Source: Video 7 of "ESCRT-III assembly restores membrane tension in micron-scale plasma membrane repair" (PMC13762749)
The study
The authors wound the epidermis of living adult C. elegans (hyp7, a large multinucleated syncytium) with a laser, a needle or ultrasound, film the plasma membrane repair, and test what the ESCRT-III machinery does in it. VPS-32 is the worm ortholog of the ESCRT-III protein CHMP4B.

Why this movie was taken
It is part of the description of needle wounds, with VPS-32 and the plasma membrane imaged together. A young adult, otherwise unmutated for VPS-32, was punctured by hand with a pulled glass needle. Top left: myr::mKate2, a plasma membrane marker expressed in the epidermis (shown in magenta; the caption calls it red). Top right: VPS-32::GFP, from a single-copy transgene under its own promoter (green). Bottom left: the two merged; overlap looks white. Bottom right: time after wounding (HH:mm:ss). Spinning-disk confocal, one frame per minute, from 5 min to 1 h 35 min after wounding; the moment of wounding is not shown. Scale bar 10 µm.

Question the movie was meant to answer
How are VPS-32 and the plasma membrane marker distributed around a needle wound over time, and how do the two signals relate to each other?

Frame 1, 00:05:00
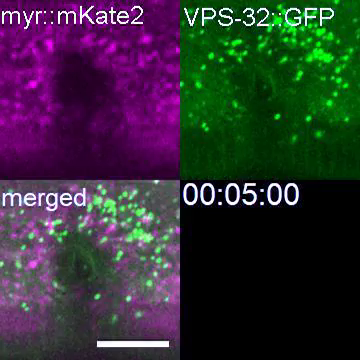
The adult epidermis here is hyp7, a syncytium whose many nuclei share one continuous cytoplasm beneath the cuticle, so a puncture opens a large shared compartment that cannot simply discard a damaged cell. In other wounded cells, calcium entry triggers rapid membrane resealing, through vesicle fusion, endocytosis or shedding. ESCRT-III proteins such as CHMP4B normally polymerise on membrane necks to bud vesicles into multivesicular endosomes, and can also be recruited to damaged plasma membrane. The experiment asks whether the worm CHMP4B, VPS-32, gathers at a needle wound, and whether it does so where membrane gathers.

Five minutes after puncture, the epidermis has a gap roughly 7–8 µm across in its myr::mKate2-labelled membrane, with dimmer signal continuing to one side. Membrane has not visibly concentrated at the site; the surrounding patchy marker probably reflects surface folds and internal membranes. VPS-32 sits mostly in discrete puncta, probably endosomes, over a diffuse cytosolic pool. These are scattered, denser on one flank, and largely absent from the gap, where only faint curved strands of VPS-32 signal appear. Those could be early recruitment or autofluorescence from torn cuticle. Most puncta do not coincide with the brightest membrane patches. The dark zone may also include tissue pushed out of focus, so it does not prove an open hole.

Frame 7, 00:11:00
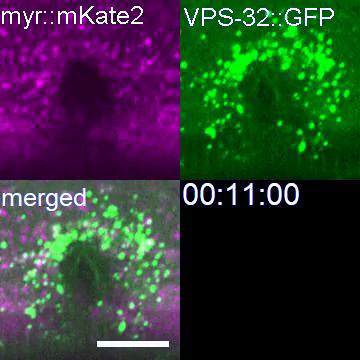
The epidermis is gathering VPS-32 around the wound before any visible build-up of membrane. Between about 6 and 8 minutes, puncta multiply and brighten into an arc along one side of the gap. By 11 minutes the arc has coarsened into dense clusters close to the rim, with more scattered puncta down both flanks. Some small puncta farther from the arc also become larger and brighter, so VPS-32 is probably loading onto existing endosomes as well as arriving on moving or newly formed ones. A focus shift could add to this, but the membrane marker shows no matching gain.

The myr::mKate2 gap persists, at most slightly narrower, without a bright membrane rim. A few clusters overlap membrane patches, but most VPS-32 does not, which fits an endosomal response beside the wound better than a continuous ESCRT coat on its edge. The faint strands inside the gap have not strengthened, favouring torn-cuticle autofluorescence over early recruitment.

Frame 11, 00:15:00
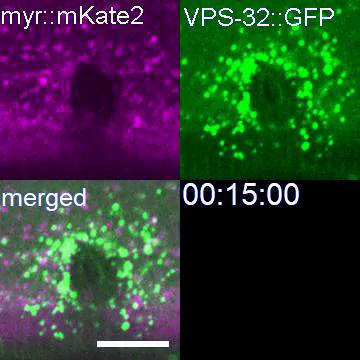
The epidermis is extending its VPS-32 response around the wound, turning the one-sided arc into a horseshoe. A single punctum beside one flank at 11 minutes gains neighbours over the next minutes and becomes an elongated cluster along the rim by 14–15 minutes, while puncta also gather on the opposite flank. A dense cluster farther out loosens into separate puncta, so part of the change is probably redistribution of endosomes toward the edge, through transport or carriage with inward-moving cytoplasm, in addition to new VPS-32 loading.

The myr::mKate2 gap narrows modestly, from about 7 to 6 µm, and its open-ended side becomes better bounded as marker fills in there. This suggests that membrane or cortex is advancing, although tissue returning to focus could contribute. The rim still has no bright membrane band, so VPS-32 build-up continues to precede visible membrane accumulation. VPS-32 remains clustered and incomplete around the edge, and absent as puncta from the gap itself.

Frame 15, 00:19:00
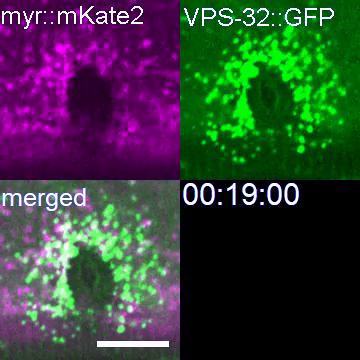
The epidermis is closing the gaps between VPS-32 clusters at the wound margin, and membrane now begins to concentrate there too. From 15 to 17 minutes, two clusters on one flank merge into a nearly continuous band along the rim. By 19 minutes the arch between the flanks has filled abruptly with crowded puncta, while the remaining side stays sparse. Endosomes are probably clustering or fusing as they load more VPS-32. One roughly 2 µm ring of signal beside the densest cluster could be an enlarged endosome coated on its outer membrane, or puncta that happen to encircle a dark space.

myr::mKate2 brightens at 18–19 minutes, mainly beside the early VPS-32 band, where overlap increases. This would fit membrane arriving after VPS-32, either as vesicles or as internalised plasma membrane, but the simultaneous jump and sharper texture in both channels suggest that refocusing contributes. The gap remains about 6 µm wide, so this accumulation has not yet produced visible closure.

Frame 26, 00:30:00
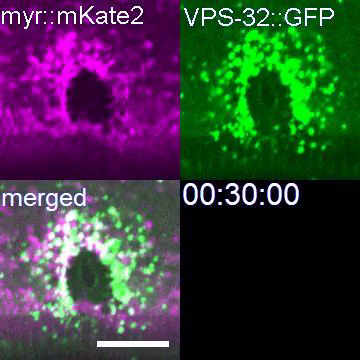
The epidermis is now concentrating membrane at the wound margin, roughly where VPS-32 gathered first. From about 23 minutes, myr::mKate2 brightens along the early VPS-32 flank and over the arch. By 30 minutes it forms a sharper partial rim, and many VPS-32 puncta there also carry the membrane marker. Because the gain persists, it supports real accumulation more than the refocusing I suspected at 19 minutes. The VPS-32 bodies could be endosomes holding internalised plasma membrane, or they could lie among membrane delivered to the edge: in this same epidermis, Golgi-derived membrane gathers at wounds and overlaps strongly with myr::mKate2 (PMC10176212). The frames cannot separate the two sources.

On the opposite flank, VPS-32 clusters merge into a thick band by about 26 minutes. Scattered puncta farther out do not become fewer meanwhile, so the band is probably fed by new VPS-32 loading or replenished from outside, and not simply by draining the local puncta inward. This band contains little myr::mKate2, whereas membrane marker faintly borders the formerly open side with few VPS-32 puncta. The two signals can therefore accumulate separately. The gap stays about 6 µm wide: its edge is being organised, without clear contraction.

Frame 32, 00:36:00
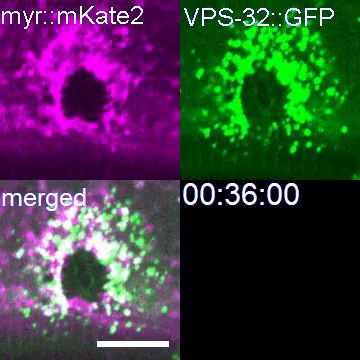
The epidermis is adding membrane to the VPS-32-rich flank that had little of it at 30 minutes, so membrane build-up follows VPS-32 there too, with a longer delay than on the first flank. From about 31 minutes, myr::mKate2 strengthens at the junction of the arch and this flank, then reaches patchily along the band. By 36 minutes the upper part carries both markers strongly, while the lower part remains richer in VPS-32. VPS-32-positive endosomes there are probably gaining internalised plasma membrane, or membrane vesicles are packing among them; this resolution cannot separate the two.

The band also loosens into coarser clusters, and puncta over the arch look larger, as endosome fusion or clustering would produce. On the formerly open side, a membrane band thickens with few VPS-32 puncta, so membrane can accumulate without a matching local VPS-32 build-up. The gap looks slightly rounder but stays 6–7 µm across: the rim is being reinforced without clear closure.

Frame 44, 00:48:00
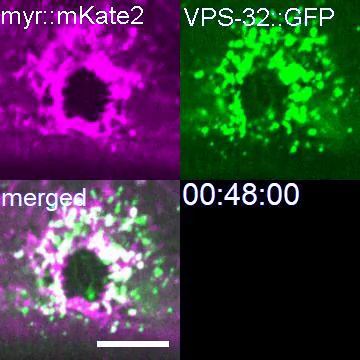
The epidermis is joining its membrane patches into a nearly continuous rim while VPS-32 stays in separate clusters. From about 38 minutes, myr::mKate2 spreads down the late-filling flank, and by 44–48 minutes it links with the thickened band on the formerly open side. The flank's VPS-32 band meanwhile breaks into a few coarse clusters that now mostly carry membrane marker, as expected if endosomes cluster or fuse while gaining internalised membrane.

On the opposite flank, VPS-32 thins and loses its link to the arch, yet membrane persists there and lines the gap inside the remaining puncta. ESCRT-III may be disassembling, or its endosomes moving away. Thus VPS-32 arrives first, but sustained membrane accumulation does not require equally high local VPS-32.

A few small VPS-32 puncta appear along the formerly open side after 40 minutes, and a dim spot without matching membrane persists just inside the gap, perhaps early recruitment or out-of-focus material. The gap remains roughly 6 µm wide: its rim is consolidating, not closing.

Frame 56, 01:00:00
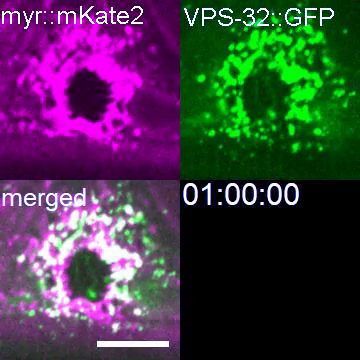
The epidermis has largely settled into a stable ring, with slow local remodelling. myr::mKate2 thickens inward along the early VPS-32 flank, trimming the gap from about 6.3 to 6 µm, mostly from that side. The strip of this flank nearest the gap now carries strong membrane marker but almost no VPS-32, so membrane may be advancing past the VPS-32 bodies. It could also just be stacking on the edge, so this is not yet convincing closure.

On the formerly open side, the small VPS-32 puncta shift into a loose row without becoming clearly more numerous, while the membrane band there keeps thickening. Membrane therefore does not need dense VPS-32 to arrive first everywhere. Meanwhile, the lower early-flank band shortens into separate puncta, while the large clusters on the late-filling flank persist and overlap strongly with membrane. Such lasting signal does not mean a static coat: in a separate large laser wound from the same study, bleached VPS-32 regained roughly half its brightness within two minutes. Exchange of ESCRT-III on persistent structures is therefore plausible here too, beyond one brief resealing event. The dim VPS-32 spots inside the gap still lack matching membrane.

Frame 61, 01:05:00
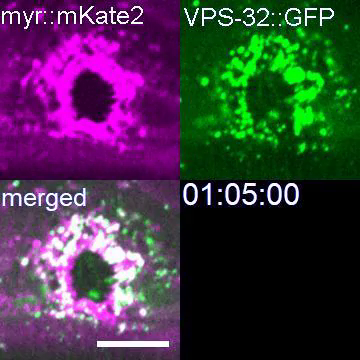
The epidermis is compacting VPS-32-positive material on the wound margin while the gap itself barely changes. Where the arch meets the late-filling flank, an irregular cluster becomes a rounded body about 2–3 µm across by 65 minutes, and a neighbouring arch cluster also consolidates. Lower on that flank, separate clumps join into a longer one. Both large bodies near the arch carry strong myr::mKate2, so membrane-bearing VPS-32 compartments, probably endosomes, are packing together or fusing; bright signal could hide several touching vesicles, and it does not tell whether their membrane was internalised or delivered.

Over the outer arch, VPS-32 puncta and membrane patches both thin. This could mean inward movement or turnover, but a small focus change is possible because both markers fade together there. The VPS-32 strand between arch and early flank, poor in membrane at 60 minutes, breaks up and overlaps more with membrane.

The rim remains continuous around a roughly 6 µm gap. The spot of VPS-32 signal inside it still has no matching membrane.

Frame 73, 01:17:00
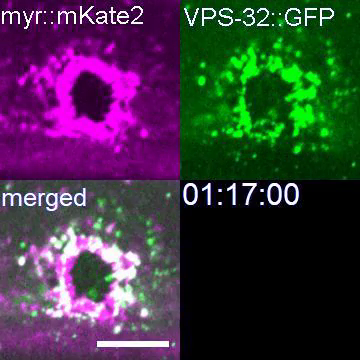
The epidermis is stripping VPS-32 puncta and membrane patches from the outer arch while keeping a compact, smoother membrane rim. Over these 12 minutes the outer arch loses most of both markers, whereas the outer early flank keeps most of its patches and nearby puncta stay sharp. A loss confined to one sector makes inward packing or local turnover more likely than bleaching or the focus change I considered at 65 minutes, although a slight tilt could contribute.

VPS-32 is also redistributing close to the ring. On the early flank, puncta align into a thin line above a longer cluster, and much of this signal lies 1–2 µm behind a strip of membrane facing the gap. On the formerly open side, the loose row becomes more connected and covers clearly more of the rim, well after membrane filled in there. The order on that side is thus reversed, with dense VPS-32 following membrane, as expected if ESCRT-III joins compartments sorting membrane already gathered. The large late-flank clusters persist, still rich in both markers.

The gap narrows to about 5.5 µm and loses roughly a tenth of its area, a slow but real inward advance of the membrane edge. The VPS-32 spot inside dims without acquiring membrane.

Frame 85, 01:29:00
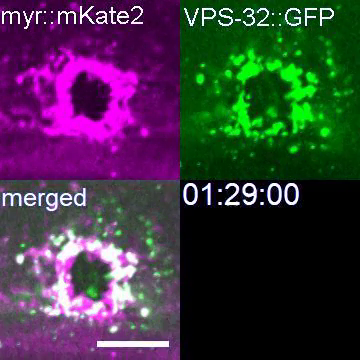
The epidermis is starting to push membrane into the gap itself. From about 87 minutes a faint tongue of myr::mKate2 grows from the arch edge toward the centre, reaching about 1 µm by 89 minutes, and it carries no VPS-32 above the background. It could be new membrane spreading over the wound, a fold tipping into view, or deeper membrane rising into focus. The whole edge is also still creeping inward, taking the gap to about 5.3 µm wide and removing roughly another tenth of its area in 12 minutes.

Behind the edge, VPS-32 consolidates into fewer, larger bodies. Where the arch meets the early flank, an elongated cluster shortens into a compact body about 2–3 µm across, and the thin line of puncta below it largely disappears. On the formerly open side the loose row coarsens into a few clumps, and on the late flank two neighbouring clusters become joined. This fits VPS-32-positive endosomes packing together or fusing, with some ESCRT-III probably lost between them. Most of these bodies also carry myr::mKate2, while the rim stays continuous even where VPS-32 is sparse.

The VPS-32 spot inside the gap, on the side away from the tongue, becomes brighter again, so its earlier dimming was not a lasting loss; it still has no matching membrane.

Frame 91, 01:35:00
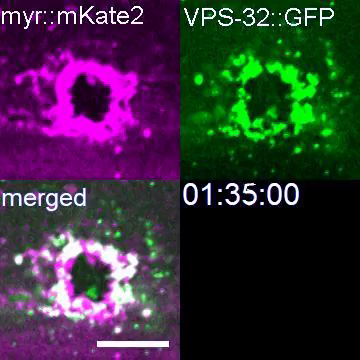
The epidermis is extending its membrane tongue while VPS-32 clusters link up behind the edge. The tongue from the arch reaches about 1.4 µm into the gap by 91 minutes, then lengthens little as it brightens, still without VPS-32. On the formerly open side, loose VPS-32 clumps join from about 92 minutes into a curved strand that meets the lower end of the early flank. Over the arch, a separate cluster becomes continuous with the large body at the late-flank junction. Endosomes are probably still packing together or gaining VPS-32, though touching clusters cannot be told from fused ones. On the upper early flank VPS-32 remains as small separate puncta, beside unbroken myr::mKate2.

The gap is now about 5.3 µm wide and roughly a third smaller in area than at 35 minutes, so the edge has advanced slowly and steadily, but no membrane bridges it and the inner VPS-32 spot is still unmatched. By the end, most large VPS-32 bodies overlap membrane, but VPS-32 forms a clustered, incomplete ring, while membrane forms a continuous one facing the gap. VPS-32 usually gathered first, and its persistence for 90 minutes fits prolonged processing of membrane at the wound. This movie shows association, not whether VPS-32 is required for repair.

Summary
Hyp7 is a continuous syncytium, so it must repair a puncture locally. ESCRT-III normally buds vesicles into endosomes; in this epidermis its knockdown also blocks recruitment of the fusion proteins SYX-2 and EFF-1 to wounds (PMC7855202). At 5 min the wound was a roughly 8 µm gap in myr::mKate2, with VPS-32 in scattered puncta, as in unwounded epidermis from the same study. Puncta brightened and multiplied into an arc by 11 min, a horseshoe by 15 min and a crowded, incomplete ring by 19 min. Membrane marker began to concentrate at 18–19 min, formed a partial rim by 30 min and a nearly continuous one by 48 min. From about 60 min, VPS-32 coarsened into fewer, larger bodies, most carrying membrane marker. These are probably endosomes: RAB-5 and RAB-11 vesicles gather at laser wounds in this epidermis within 10–15 min (PMC7043892). Their membrane may be internalised, or delivered, for example from the Golgi (PMC10176212). The gap narrowed to about 6 µm early. It then lost about a third of its area between 35 and 95 min as the edge crept inward, and a membrane tongue entered it from about 87 min. Closure was slow and incomplete.

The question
VPS-32 gathers around the needle wound as a clustered, incomplete ring, and membrane marker as a continuous one that reaches closer to the gap. VPS-32 usually comes first: it precedes membrane by roughly 8 min on the early flank and 15 min on the late one. Overlap then rises, becoming extensive at 48 and 65 min, and remains high at 95 min. The match is never complete: membrane filled the formerly open side by 48 min, and VPS-32 became dense there only after about 65 min. The movie answers the distribution question clearly for this one wound. It answers the relationship only partly, because saturation, focus changes and resolution hide whether VPS-32 sits on the plasma membrane or on endosomes, and the first five minutes are missing.

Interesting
1. On the early flank, VPS-32 and membrane share the edge at 30 min, but by 60 min a strip about 1 µm wide facing the gap is rich in membrane and poor in VPS-32. The edge may advance past the VPS-32 bodies, or VPS-32 may leave it. The late-growing membrane tongue also lacks VPS-32. Fairly sure of the pattern, unsure of the cause. Test: unsaturated super-resolution z-stacks with RAB-5, RAB-11 and Golgi markers, and electron microscopy.

2. Membrane patches over the outer arch build up until about 60 min and then, with the VPS-32 puncta there, almost vanish by about 80 min, while the outer early flank changes little. Material may pack inward or be degraded. Bleaching is unlikely because the loss is local; tilt could contribute. Test: track photoconverted VPS-32 or membrane, and perturb actin, microtubules or lysosomes.

3. A VPS-32::GFP spot without matching membrane appears inside the gap at about 43–46 min and persists, fluctuating in brightness. It could be autofluorescent cuticle, material at another depth, or protein on unlabelled membrane. Low confidence that it is recruitment. Test: image wounded worms without GFP, and use a second membrane marker in z-stacks.

